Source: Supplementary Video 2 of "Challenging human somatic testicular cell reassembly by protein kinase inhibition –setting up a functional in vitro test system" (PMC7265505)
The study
The authors enzymatically disperse testis tissue from adult human donors (patients undergoing gender-confirming surgery after hormone therapy), culture the mixed primary testicular cells in 24-well plates, and test whether this culture can serve as a quantitative assay for drug effects, using the broad-spectrum protein kinase inhibitor K252a.

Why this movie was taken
It is the vehicle control, with the solvent DMSO (0.5% v/v in the methods) and no K252a, for comparison with drug-treated cultures. About 5 x 10^5 cells were seeded per well. It is a single-panel, greyscale, transmitted-light (phase-contrast) time-lapse with a 10x objective at 35 °C and 5% CO2. There are no fluorescent markers, so cell types are not labelled; the paper calls the multicellular clumps aggregates. Recording began on day two after seeding, with one frame every 10 min for about 44 h (263 frames; 5 frames per second, so 1 s of video is 50 min). No clock or scale bar is visible in the frames seen.

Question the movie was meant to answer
How do the cells and aggregates behave over time in vehicle alone, and do their shape, position or arrangement change?

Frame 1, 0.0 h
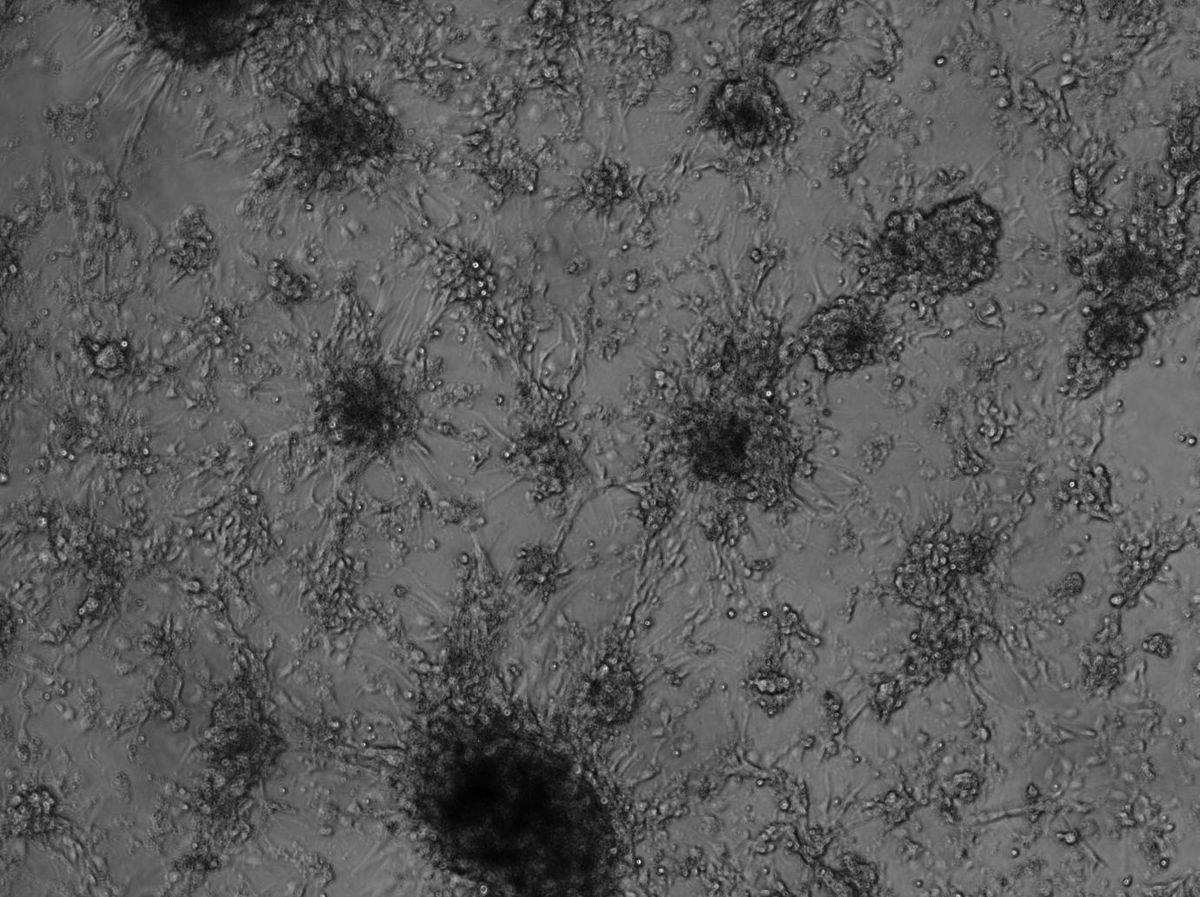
Dispersed adult testis puts back into one dish cells that normally live in separate compartments: Sertoli cells and any surviving germ cells from inside the seminiferous tubules, and the contractile peritubular myoid cells, Leydig cells, fibroblasts, endothelial cells and macrophages from the tubule wall and interstitium. After hormone therapy the later germ cells are often lost, although spermatogonia survive in most testes (PMC6572223), so somatic cells probably dominate, though nothing here is labelled. In rat testicular cultures, Sertoli cells migrate into clusters and contractions of peritubular cells draw those clusters together into cords (PMC3610873). That probably needs cadherin and integrin adhesion, actomyosin contraction and migration, all tuned by kinases, which is why K252a should disturb it. This vehicle well shows what the cells do without the inhibitor.

By day two the culture is already partly organised. Cells have gathered into many aggregates, from small clusters to a few masses thick enough to block the light, some perhaps begun as undigested tubule fragments. Elongated, fibroblast- or myoid-like cells have spread on the plastic, radiating from aggregates and lining up in strands between neighbours, as between the central aggregate and the smaller cluster beside the largest mass. Such alignment suggests tension along these bridges, but one frame cannot show pulling. Scattered round cells may be unattached, dying or germ cells.

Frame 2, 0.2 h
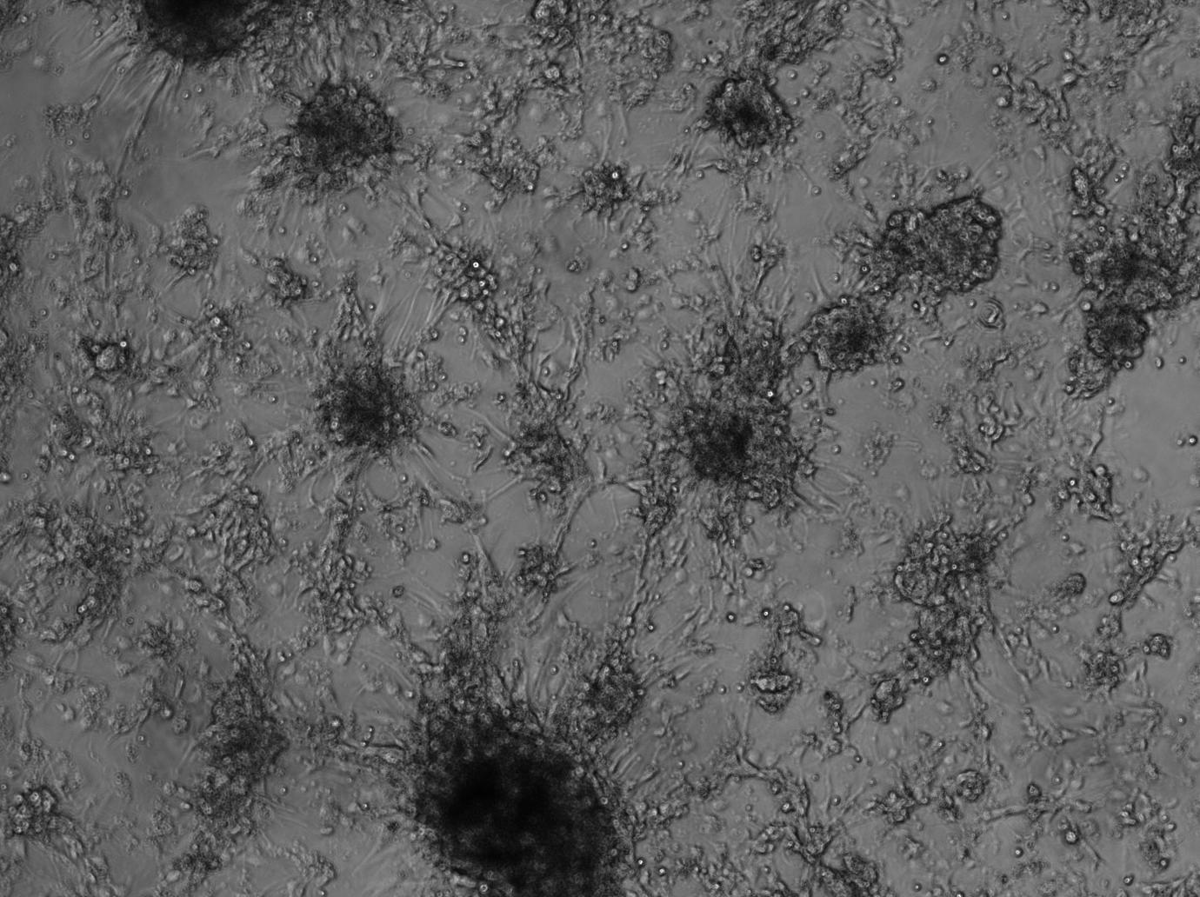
Over these ten minutes the culture holds its architecture. Every aggregate keeps its neighbours and its approximate outline, and the cell strands still join the central aggregate to the small cluster beside the largest mass. The changes are local: individual cells along that strand and around the cluster's edge shift and change shape slightly, and the strand looks a little straighter and tighter, though one step this small cannot separate contraction from cells simply rearranging.

This fits living, adherent cells that are crawling and probing, probably by actin-driven protrusion and by making and releasing integrin contacts. Moving a whole aggregate would mean many cells pulling together against their attachments to the plastic and to neighbouring clusters, which in other contractile cultures usually takes hours. The interval therefore serves mainly as a baseline: tension in the bridges remains plausible but untested, and sustained shortening or approach of the aggregates would be the evidence for it.

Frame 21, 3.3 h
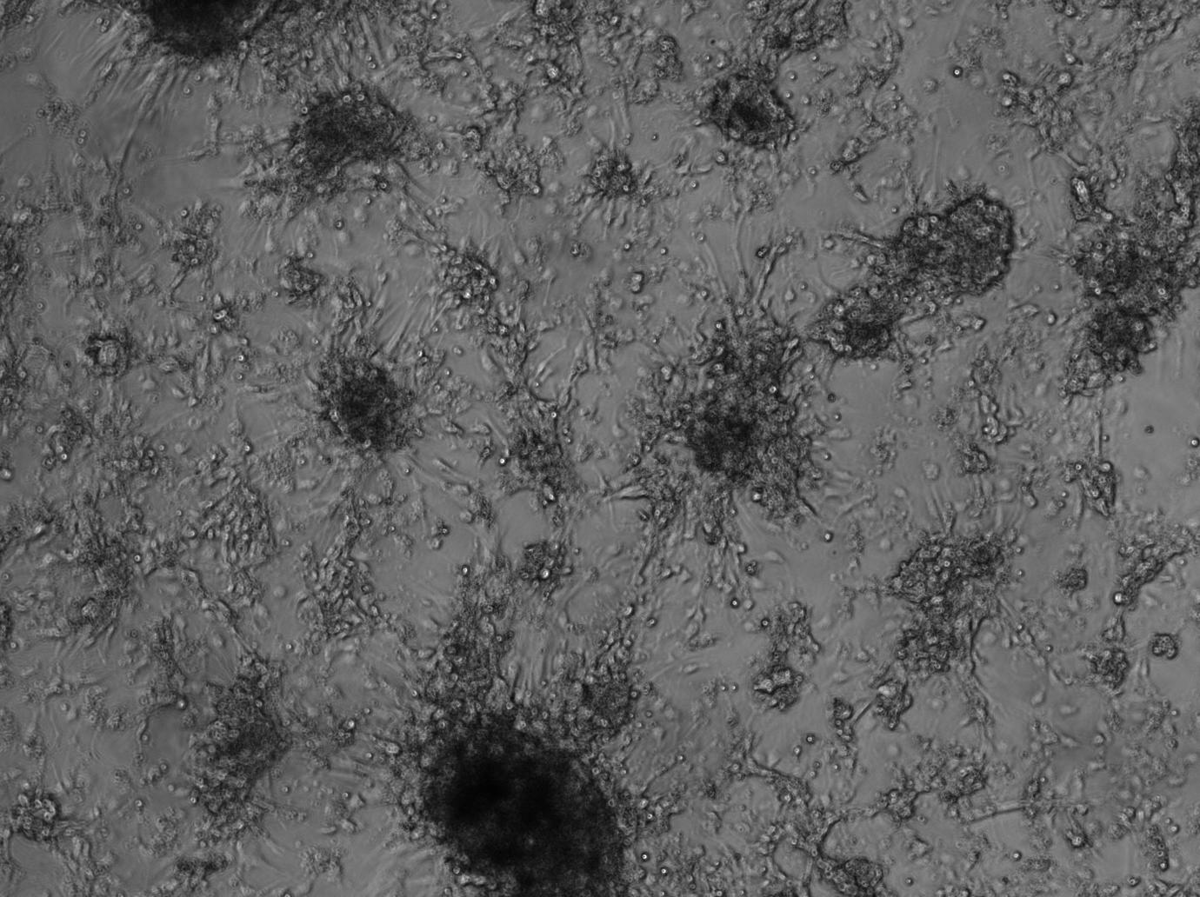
Neighbouring aggregates are beginning to join, while one longer cell bridge gives way. The small aggregate between the central one and the large, smooth-edged aggregate beyond it shifts away from the centre. Cells gradually fill the gap on its far side until, by about 3 h, the two form one continuous, lobed mass, while its link back to the central aggregate narrows to a thin neck. Probably cells at the facing edges made cadherin contacts and actomyosin pulled the surfaces together, although cells migrating into the gap could also close it.

The strand from the central aggregate toward the cluster beside the largest mass becomes patchier and does not clearly shorten, so my earlier impression of it tightening is not supported as a lasting trend. Its cells may have released, retracted or torn under load. The aggregate to the left of centre, by contrast, keeps long cells radiating from it onto the plastic, some of them lengthening on its lower side, so loss of attachment is local and not general. The largest mass keeps its size and the sharpness of its edge, and most aggregates stay in place, probably anchored by their spread cells.

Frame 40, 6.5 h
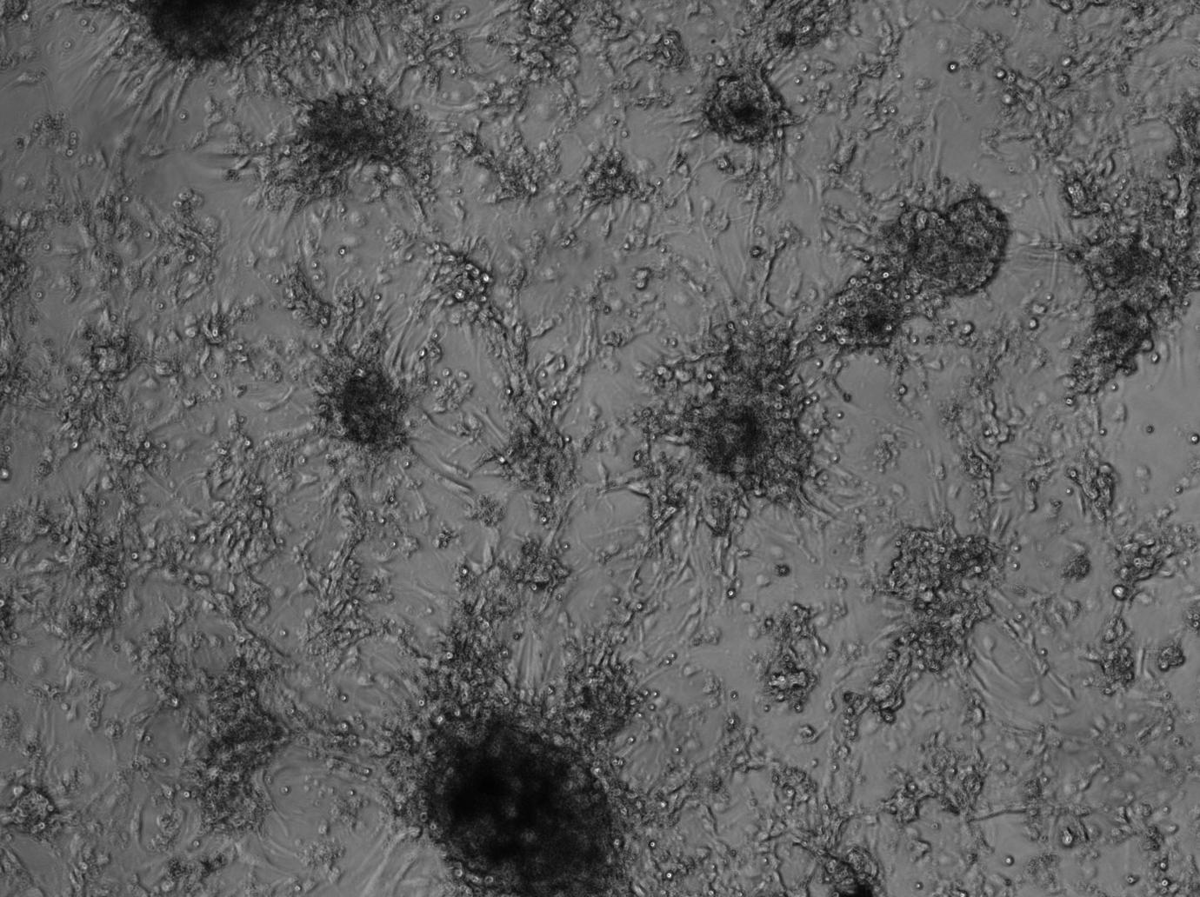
The spread cells are now extending and lining up while most aggregates stay largely in place. Around the central aggregate, long, thin cells fan out over the plastic on the side away from its lobed neighbour, clearest from about 5 h. Long cells also persist around the aggregate to the left of centre, and parallel strands become clearer between the smooth-edged lobe and the neighbour beyond it. These are probably fibroblast- or myoid-like cells building actin bundles and integrin adhesions, which would let them both anchor aggregates and transmit pull.

Joining continues. Inside the lobed mass the two former aggregates draw closer, their centres approaching by about an eighth, and the central core moves a little toward them although the neck stays thin. The loose aggregate nearest the lower right becomes continuous with a small outlying cluster, perhaps through cells migrating into the gap. From about 5 h a dense, light-blocking clump comes into view at the edge of the field beneath a small ring of cells, so at least one mass is travelling, by cell pull or drift. In contrast, a tight little ring-shaped cluster near the left edge loosens, suggesting that its cells are spreading outward.

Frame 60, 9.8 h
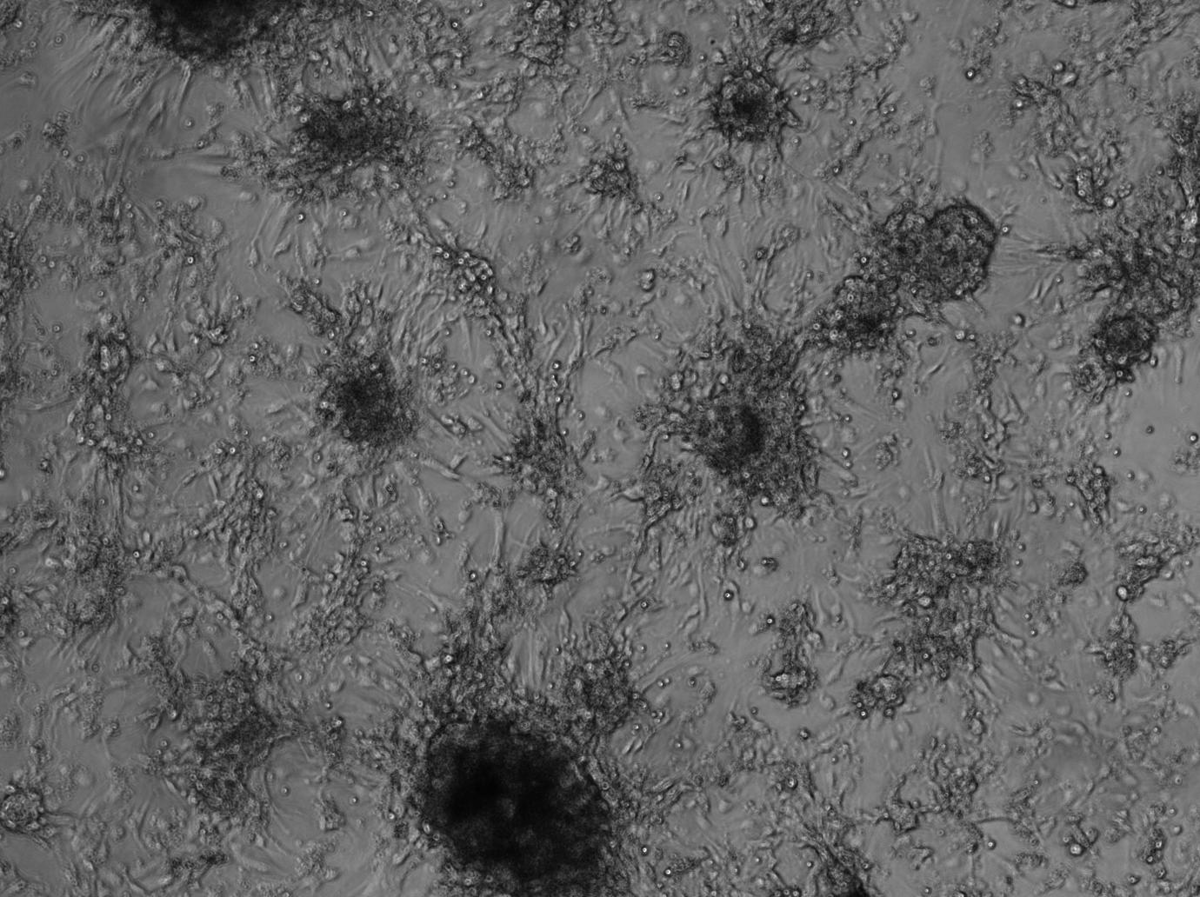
Local compaction now proceeds alongside outward spreading. In the aggregate across the gap from the lobed mass, the lower cells draw in their loose tail and round into a tight, sharp-edged ball, mostly from about 7.7 h, while the upper cells stay loose. The tail of the lower-right aggregate likewise gathers into a small, rounded cluster, so the join I described there is being remodelled, not consolidated. Stronger cell–cell adhesion and actomyosin tension at the surface probably drive this rounding, though different cell types sorting apart could contribute.

The lobed mass creeps back slightly toward the central aggregate, and the cells bridging its far side remain stretched across the widening gap. This fits a tug between opposing attachments, but does not measure force. Elsewhere, cells form a clearer chain running from the upper-left aggregate toward the centre, and the ring-like upper cluster sends out processes, so adhesion and migration remain active.

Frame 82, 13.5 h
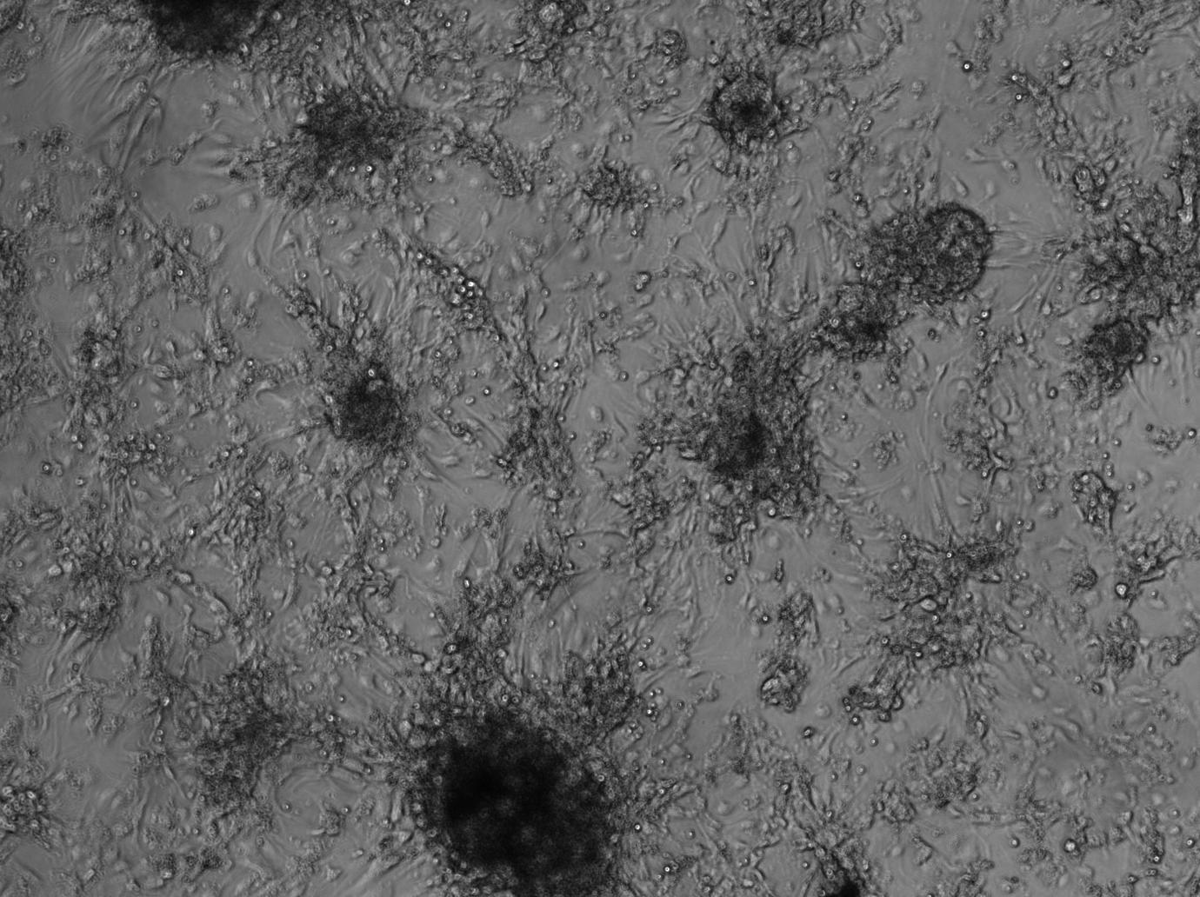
Adhesion and tension are still being redistributed, and new links form as old ones fail. In the aggregate across the gap from the lobed mass, the ball of cells loses its sharp edge, mostly after about 11.7 h, and cells spread again from its lower side. The small cluster below the lower-right aggregate also loosens, so neither rounding marked a permanent step. In contrast, the outer lobe of the lobed mass smooths from an angular to a rounder outline, suggesting that cell–cell adhesion and cortical tension are evening out its surface, and from about 12 h cells begin to fill its thin neck to the central aggregate.

The upper-left aggregate exchanges one link for another. The cell chain heading toward the centre largely loses its connection to it after about 11 h, probably by release or retraction, though cells may simply have crawled away. Meanwhile a small string of cells beside this aggregate joins it by 13.5 h and extends from its flank as a cord. Long, thin processes also rise from the lower-right aggregate. Turnover of attachments in several directions could explain why most aggregates hardly move despite this activity.

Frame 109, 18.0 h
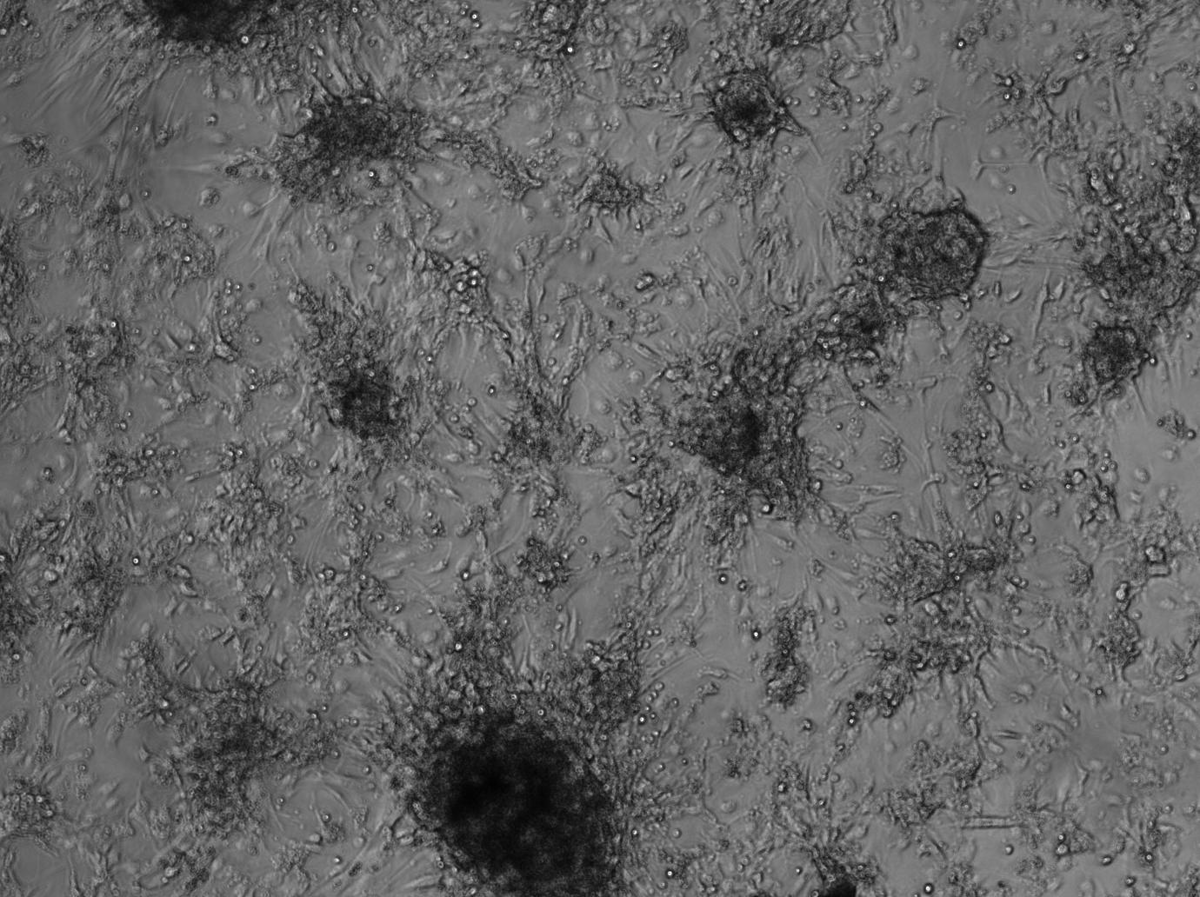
Spreading and alignment outweigh compaction in several smaller clusters. From about 15.7 h the lower-right aggregate opens into an upper band and a lower group, with elongated cells stretched between and beyond them, and its rounded tail loosens into a diagonal arm. The ring-shaped cluster above and beyond it also loosens into an elongated group. Cells here are probably exchanging cell–cell contacts for integrin adhesions to the plastic, although pull from outlying cells could also draw the clusters apart.

Elsewhere cells consolidate. The ball across the gap from the lobed mass rounds up again with a sharp edge, so its loosening at 13.5 h reversed within hours. The crease inside the lobed mass fades and its outer part becomes one compact body, suggesting that cell–cell contacts are consolidating there. Its rounder outline turns angular again, with processes at the corners, so the smoothing I described was temporary; anchored cells may be pulling on its surface. The chain toward the centre regains its link to the upper-left aggregate, and long cells line up more clearly between the central aggregate and the cluster beside the largest mass, partly rebuilding that bridge, yet neither of those two aggregates approaches the other.

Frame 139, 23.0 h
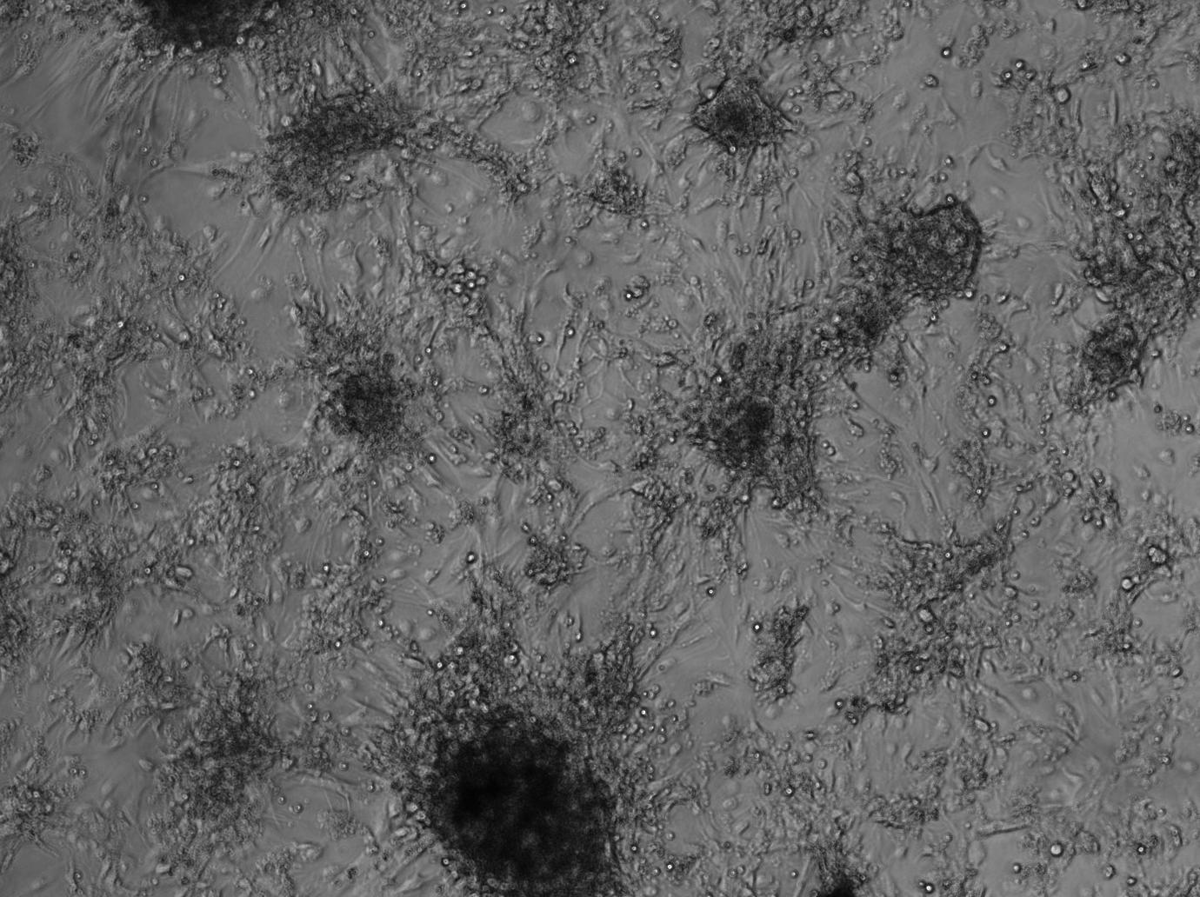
The cells now turn several loose contacts into broad connections. In the neck between the central aggregate and the lobed mass, cells fill in most strongly between about 18 and 20 h and stay, so by 23 h the central aggregate, the small aggregate and the outer lobe form one continuous row. The central core and the outer lobe also end slightly closer together. The cluster beside the largest mass loses its round outline and becomes a tapered shoulder of that mass, and the upper-left aggregate keeps the cord on its flank. In rat testicular cultures, contractions of peritubular cells join clusters into cord-like structures (PMC3610873); a similar pull is plausible here, though cells crawling into the gaps would look alike.

Other aggregates change shape without becoming denser. The aggregate left of centre changes from an elongated to a rounder core, its upper tail staying loose, and the ring-like upper cluster turns angular, with processes at its corners, as expected if outlying cells hold its surface. The forked chain between the left-of-centre and central aggregates loses most of its branch nearer the centre. The processes bridging the far side of the lobed mass fade, and its outer face flattens with little recoil. Either they bore little load, or other attachments hold the mass.

